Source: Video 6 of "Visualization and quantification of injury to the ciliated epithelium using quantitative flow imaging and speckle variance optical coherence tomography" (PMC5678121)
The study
The authors use OCT to examine focal (scalpel) and diffuse (calcium chloride) injury to the ciliated skin of Xenopus tropicalis embryos, and calcium chloride injury in mouse trachea. They combine particle tracking velocimetry (PTV) of fluid flow with speckle variance imaging of beating cilia.

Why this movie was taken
It is the recording after diffuse injury; a companion movie shows the embryo before it. An embryo (NF stage 36-40, anaesthetised with benzocaine) was treated with 75 mM CaCl2 and 0.02% NP40-type detergent in 1/9x Modified Ringer solution and imaged immediately afterwards. It is a single-panel, greyscale, cross-sectional OCT view; brightness is the OCT signal, with no fluorescent marker. Polystyrene microspheres, 10 µm across, were added to the fluid as flow tracers; the large speckled body is the embryo. 100 frames; the frame interval is not given. Scale bar 0.5 mm.

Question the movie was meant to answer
What do the tracer particles do in the fluid around the embryo after the calcium chloride treatment?

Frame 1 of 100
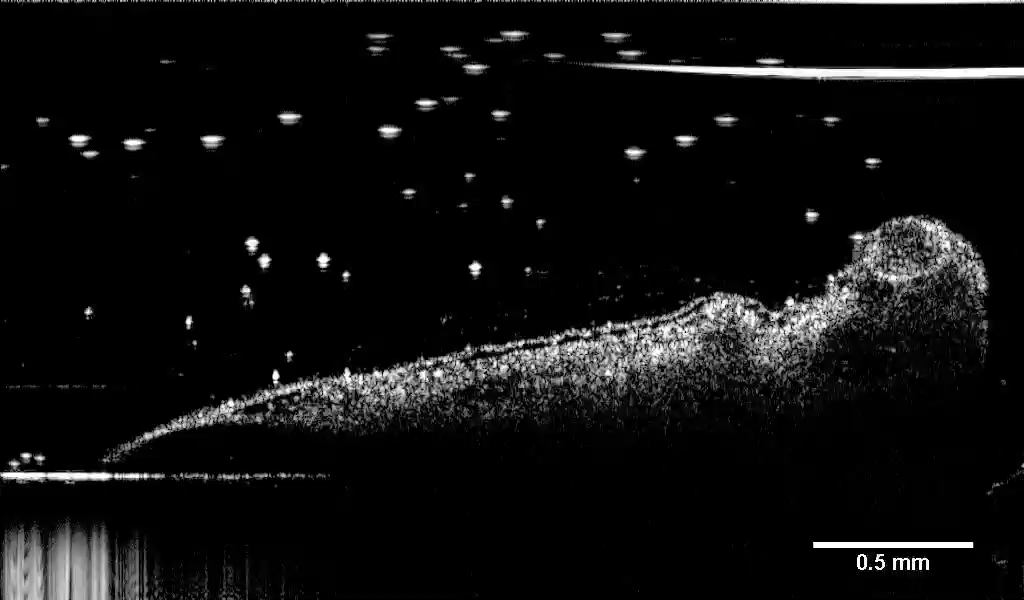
The skin of a Xenopus tropicalis embryo at this stage works as a fluid pump. Multiciliated cells scattered among mucus-secreting and ion-transporting cells each carry many motile cilia, and in Xenopus embryos their coordinated beating normally sweeps fluid from head to tail, probably helping to keep the surface clear. Benzocaine stops muscle movement without being expected to stop cilia, so directed flow near the skin should mainly report ciliary work.

Here the embryo's head, with a rounded structure that is probably the eye, leads into a trunk tapering toward the tail. Over the trunk, a thin superficial layer, likely the epidermis, is separated from deeper tissue by a dark line, and it looks continuous despite the treatment. Calcium with detergent is a classic deciliation treatment: detergent permeabilises the membrane, calcium enters, and axonemes are severed near their base, ideally leaving the cell bodies in place. Individual cilia are not resolved here, so their loss must be inferred from flow.

The microspheres are spread through the fluid, with a few near or on the skin. Fainter specks just above the trunk could be shed material or out-of-plane tracers. One frame cannot show whether pumping has stopped; the coming frames test whether tracers still stream tailward or merely drift and settle.

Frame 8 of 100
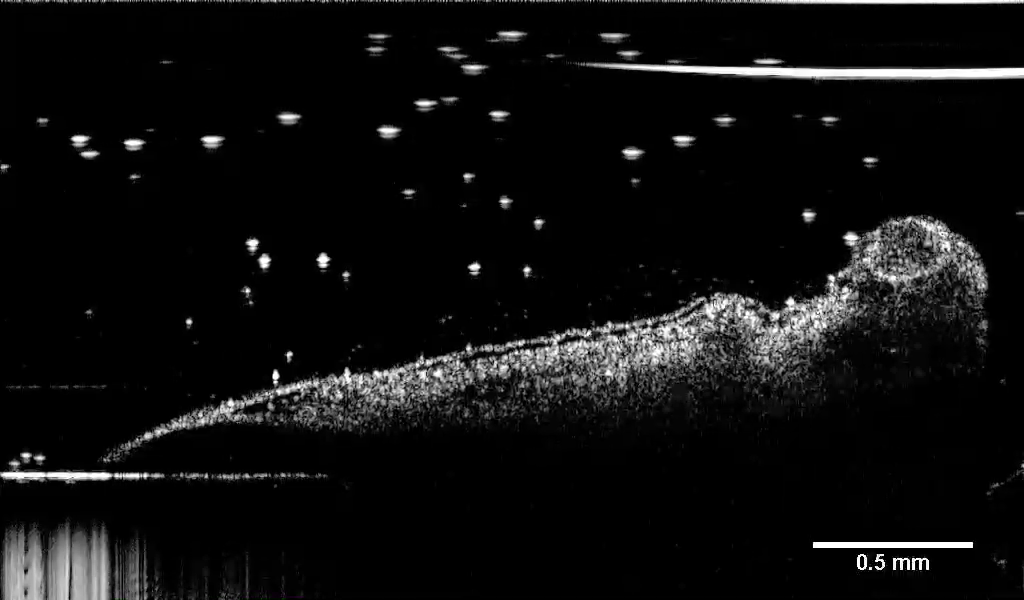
The skin is driving little or no fluid over this short interval. In an actively pumping embryo, tracers next to the epidermis should move fastest and stream tailward. Here the microspheres close to the trunk surface and tail keep their places, as do those far out in the fluid above the tail. Above the head and front of the trunk, many beads creep tailward, but by only about one bead diameter or less. The bead beside the eye moves perhaps twice as far, though it also brightens, so movement through the imaging plane may contribute.

This pattern fits severe loss of ciliary drive, probably from deciliation. The slow drift could be residual beating near the head, or leftover or thermal fluid motion; these frames cannot separate them, and without the frame interval the speed is unknown. The epidermal layer and body outline hold steady, so there is no visible sign of widespread skin detachment. The faint specks above the trunk flicker without streaming, and their identity remains unclear.

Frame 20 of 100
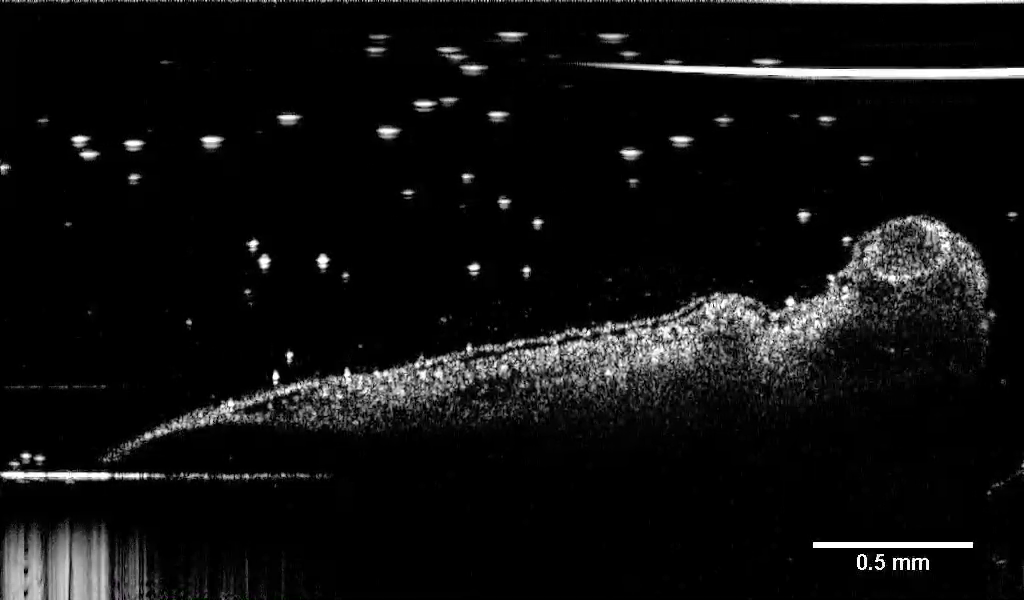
The skin still shows no effective pumping, and the weak tailward drift is concentrated near the head. Beads over the trunk and tail hold position to within a fraction of their diameter, including those at the epidermis, where working cilia should drive the fastest flow. Beads above the head and neck creep steadily tailward by about one to two bead diameters, and one ahead of the head comes in by roughly three; those higher up or farther back move less.

The bead beside the eye no longer outpaces its neighbours and it dims, so its earlier larger shift is poor evidence for strong drive at the skin. A few surviving cilia on the head could produce this local drift, but a slow background current passing over the head would look similar. The still trunk fits deciliation or stalled cilia, which tracers alone cannot distinguish. The epidermal layer remains continuous, so widespread loss of skin is an unlikely explanation.

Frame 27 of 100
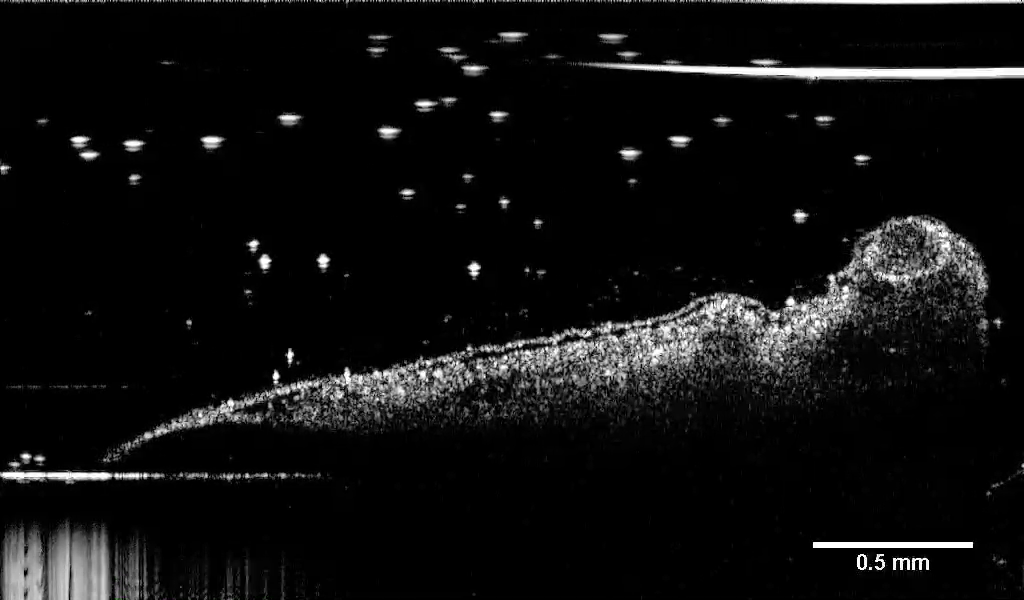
The embryo's skin still drives no measurable flow over the trunk and tail. Beads resting on or just above the posterior epidermis stay put, as do those in the fluid above them, so there is none of the fast near-surface layer that working multiciliated cells would create.

Around the head the fluid does move, and not all one way. The bead behind and above the eye moves roughly one bead diameter tailward, beads higher in the fluid about half that, and a faint bead arriving above the front of the head between one and two. A bead newly visible in front of the face instead moves down and away from the skin by nearly three bead diameters, the largest shift here. Settling would not carry it forward, so a weak local circulation is likelier. A little residual beating on the head could drive it, but so could a background current bending around the head.

Some beads over the trunk fade or brighten without shifting, probably through movement relative to the optical section, so not all motion is captured. Because 10 µm polystyrene normally settles at a few micrometres per second in water and beads over the trunk barely sink, this interval is probably short. The epidermal layer remains continuous.

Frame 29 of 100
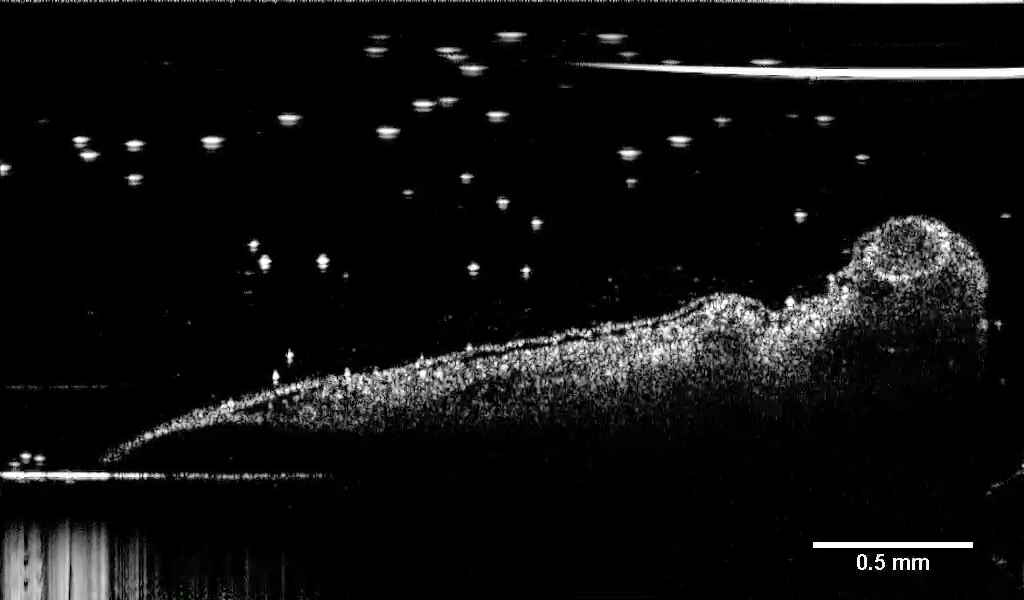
The skin still produces no visible pumping, and over this short interval the clearest change is a flicker of beads that stay in place over the trunk. Mid-water beads above the trunk shift tailward by no more than about half a bead diameter, while those above the tail and beside the posterior skin hold position. Some dim posterior beads almost vanish at frame 28 and partly return at 29, while others show strongly only at 28. Farther forward, a faint bead that also flared near frames 14 and 23 flares at 27 and goes dark, as its brighter neighbour does the opposite. Exchange that repeats in fixed places suits a slight regular wobble between fluid, embryo and optical section better than a steady sideways current.

The faint bead above the front of the head, lost for two frames, reappears slightly farther tailward. Beads touching the epidermis may be held by mucus, so their stillness is weaker evidence of lost ciliary drive than earlier notes implied. The nearly stationary free beads still argue against strong flow along the trunk, consistent with deciliation or stalled cilia. The epidermal layer remains continuous.

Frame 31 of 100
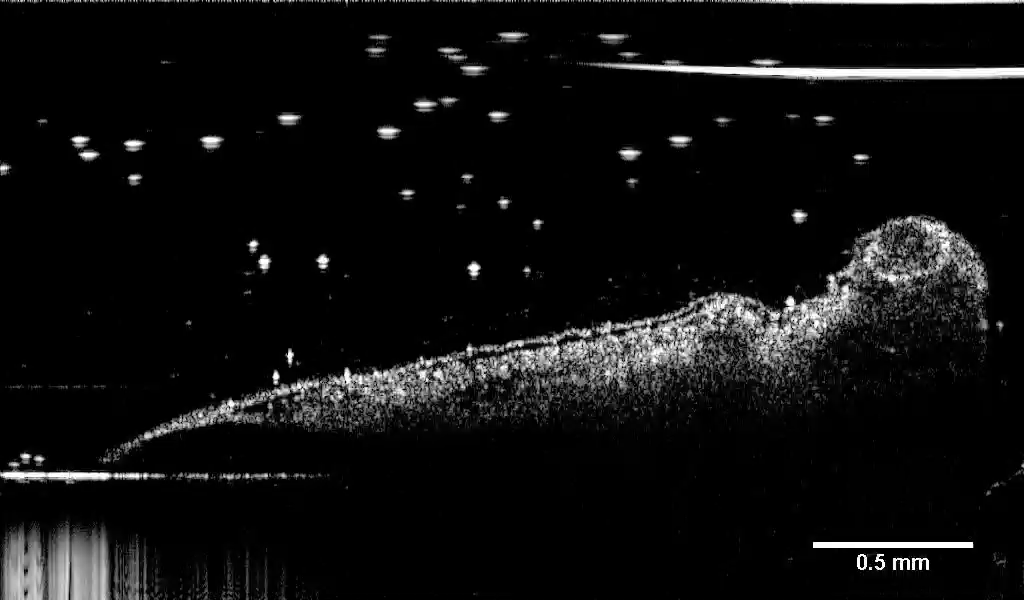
The skin still generates no visible tailward stream, and most change over the trunk is again beads brightening and dimming nearly in place. One posterior bead that almost went dark at frame 28 is bright at 30 and falls again by 31, a dim one regains a faint signal, and a bright mid-trunk bead fades as it did four to five frames earlier. Signals that return in fixed places look like a regular wobble of the scene across the optical section, not beads being carried through it. A slower sideways drift may lie underneath.

Within the plane, several mid-water beads over the trunk move slightly headward while those near the head edge tailward, each by about a third of a bead diameter. Beads have been making similar small to-and-fro swings, so this is probably part of the same wobble, and the small tailward shift over the trunk in the previous note is not good evidence of sustained directional flow.

Beads along the posterior epidermis stay put, and the layer remains continuous. This is consistent with deciliated or stalled multiciliated cells in still-attached skin.

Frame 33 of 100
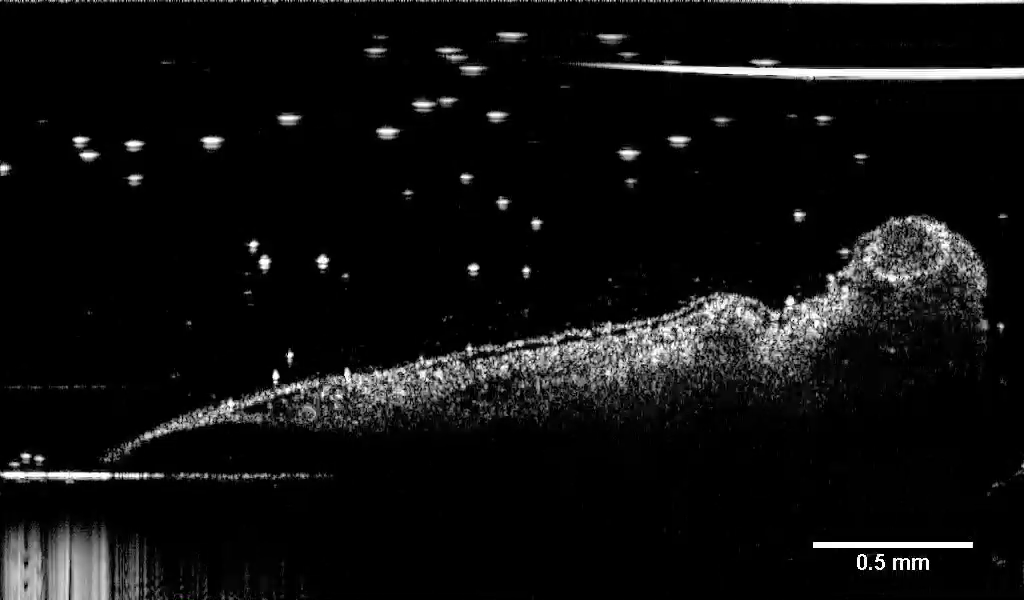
The skin of the trunk still shows no effective pumping, while the fluid above the front of the head keeps creeping tailward. The faint bead there brightens and moves about half a bead diameter in two frames, more than the other free beads. The bead in front of the face moves by less, still down and away from the skin. That local motion leaves room for a few beating cilia on the head, or for a background current turning around it.

Just behind the eye, next to the skin, another bead strengthens from faint to distinct while moving less than half a bead diameter. Strong beating beneath it should have carried it along, unless mucus holds it or it is moving mainly across the imaging plane, so drive on the back of the head looks weak.

Over the trunk one bead fades while a neighbour brightens, and mid-water beads shift slightly tailward, undoing the headward movement in the previous note. Small reversals suit the recurring wobble better than an unsteady current. Posterior beads and the epidermal layer hold position, still consistent with deciliated or stalled cells in attached skin.

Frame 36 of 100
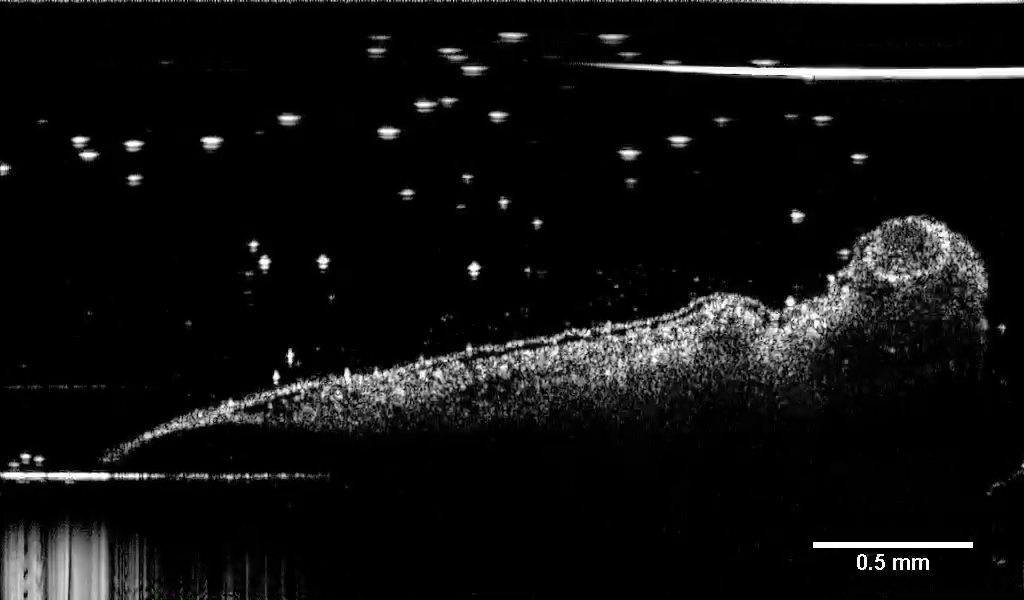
The skin still drives no visible tailward stream along the trunk, and beads there again change brightness nearly in place. In mid-water, one dim bead strengthens and a new one emerges, while neighbours dim and one just above the trunk fades to almost nothing. Several of these already dimmed and recovered within the last ten frames, so a regular wobble across the optical section explains much of the change. The faint bead above the front of the head is also dark, as it was briefly at frame 30, so it has probably not left.

Within the plane, beads above the head edge tailward and several over the front and middle of the trunk edge headward, each by about half a bead diameter or less, while those above the tail stay put. This repeats the convergence seen at frame 31. The trunk swings reverse every few frames, so they are part of the wobble, while the tailward creep above the head accumulates.

The bead beside the skin behind the eye grows brighter without moving, as those along the posterior epidermis stay fixed. Unless mucus holds them, this still favours deciliated or stalled cells in continuous skin.

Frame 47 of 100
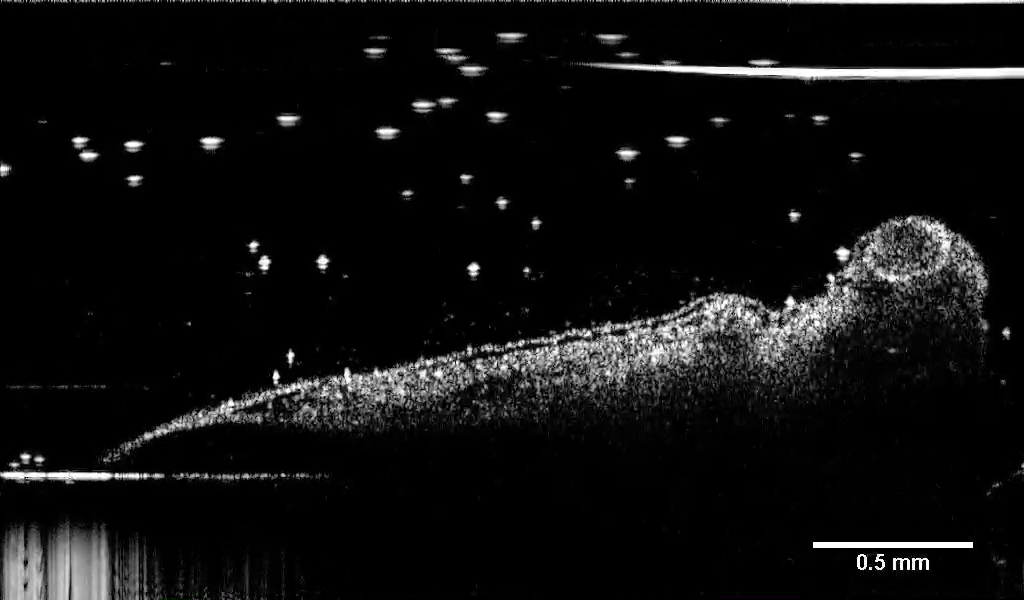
The skin of the trunk still is not pumping, but the longer interval shows that the fastest free bead is the one close to the head. A faint bead above the front of the head moves roughly two bead diameters tailward, while beads higher above the head and behind the eye creep about one. Faster flow nearer the skin is what weak residual beating would make, although a background current squeezed over the head could look similar. The bead beside the skin behind the eye brightens early, then stays distinct and shifts only about half a bead diameter, so flow there is weak or mucus holds it.

Ahead of the face, a bead brightens and moves about two bead diameters down and away from the skin. Beads over the trunk hardly sink, so local flow rather than settling probably carries it.

Mid-water beads over the front and middle trunk also edge tailward, but less, and those above the tail stay put, so the convergence in the previous note was transient. The epidermal layer remains continuous, consistent with deciliated or stalled cells still attached over most of the body.

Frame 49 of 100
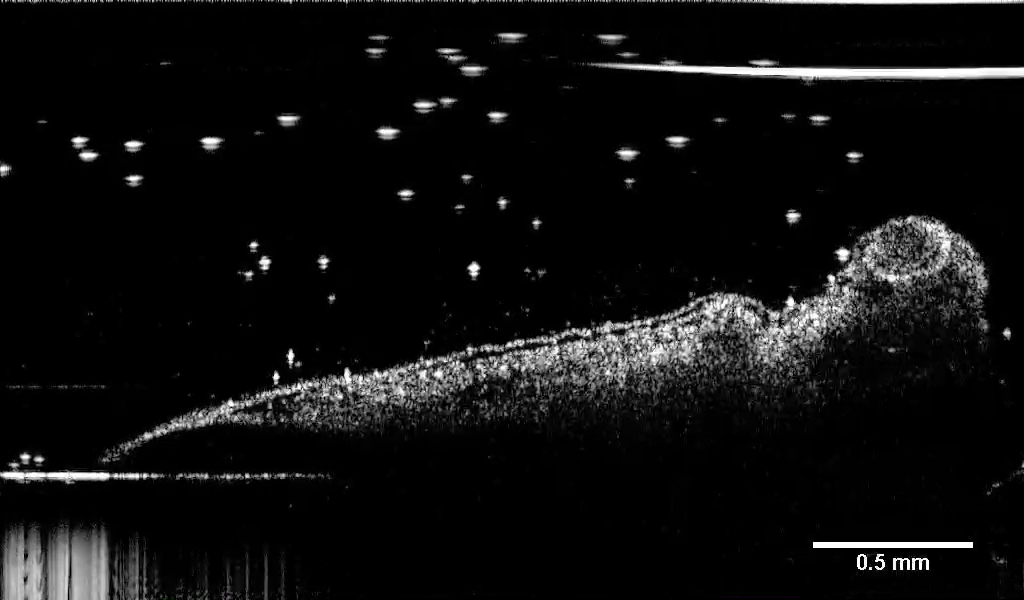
The skin still produces no visible tailward stream, and the fluid above the trunk shows two kinds of change across the imaging plane. Two beads closer to the posterior trunk emerge almost in place as others nearby fade, and one mid-water bead flares at frame 48 while its brighter neighbour dims, the same exchange seen near frames 27, 35 and 40. The recurring exchange suits a regular wobble. A few posterior beads have also been fading or strengthening over a longer time, which better fits slow drift of fluid across the section.

Within the plane, beads above the head and mid-trunk edge tailward by at most about half a bead diameter, while those beside the posterior skin and behind the eye stay put. Bright beads beside the newcomers hold both position and strength, because a bead near the edge of the optical section gains or loses signal over a much shorter distance than one well inside it. The brightness changes therefore probably reflect only micrometre-scale movement. The epidermal layer remains continuous, still consistent with deciliated or stalled multiciliated cells.

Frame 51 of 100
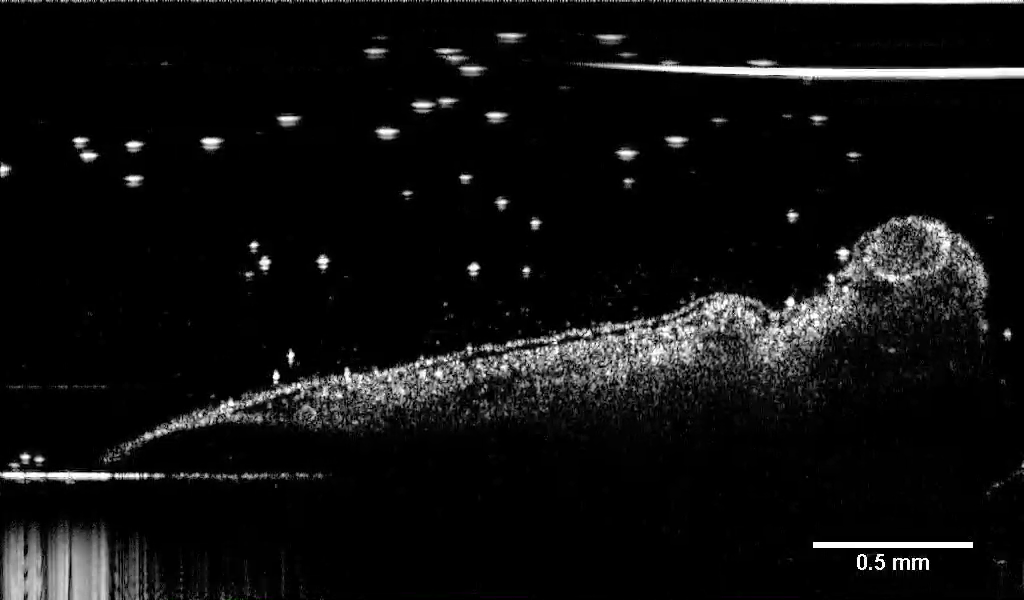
The skin still drives no visible tailward stream: mid-water beads over the trunk shift tailward by no more than about a third of a bead diameter, and those at the posterior epidermis and behind the eye stay fixed. The clearest change is again across the imaging plane. Over the trunk, one bright bead fades and the faint neighbour that flared at frame 48 vanishes as before, while a weak pair lower down gives way to one distinct bead. Several beads above the head also dim.

One of the two beads that had just emerged near the posterior trunk has largely faded again, so brief gains like this say more about wobble than about sustained drift.

Inside the posterior trunk, a small ring-like profile is distinct, in the place where it already showed at frames 8, 29, 33 and 47. It could be a gut or duct section, or just a fixed speckle pattern; its varying clarity suggests the embryo shifts slightly relative to the optical section, so bead brightness alone is weak evidence of fluid drift. The continuous skin and lack of directed transport remain consistent with deciliated or stalled cells.

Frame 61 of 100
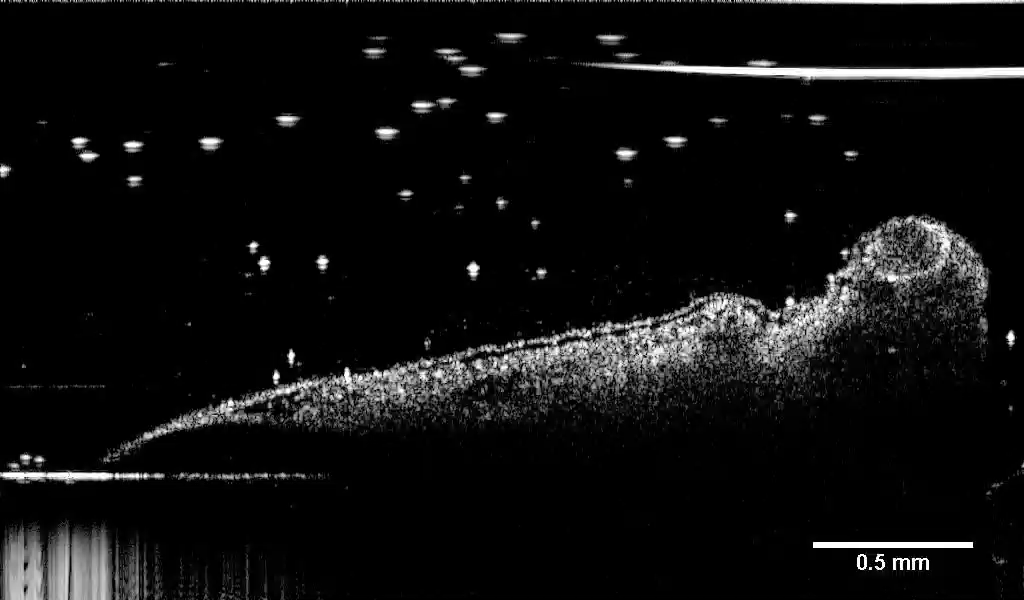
The skin over the trunk still drives no tailward stream, while the bead above the front of the head travels another two to two and a half bead diameters tailward. Beads higher above and behind the head move about one, so flow is still fastest near the head skin, as a few surviving cilia or a deflected background current could produce. The bead ahead of the face keeps moving down and away, by about one bead diameter each way.

In the last step several things change together: a bead over the trunk gives way to one a few bead diameters headward and the specks above the skin are replaced. The same two beads exchanged brightness at frames 35 and 48, thirteen frames apart each time, so the headward bead is a different one and the switch is a strong beat of the recurring wobble. Cilia would carry beads progressively tailward.

Beads on the posterior epidermis stay fixed and the one behind the eye shifts by no more than half a diameter. The ring-like profile remains faintly in place, so it may be anatomy or fixed speckle. The skin remains continuous, consistent with deciliated or stalled cells over the trunk.

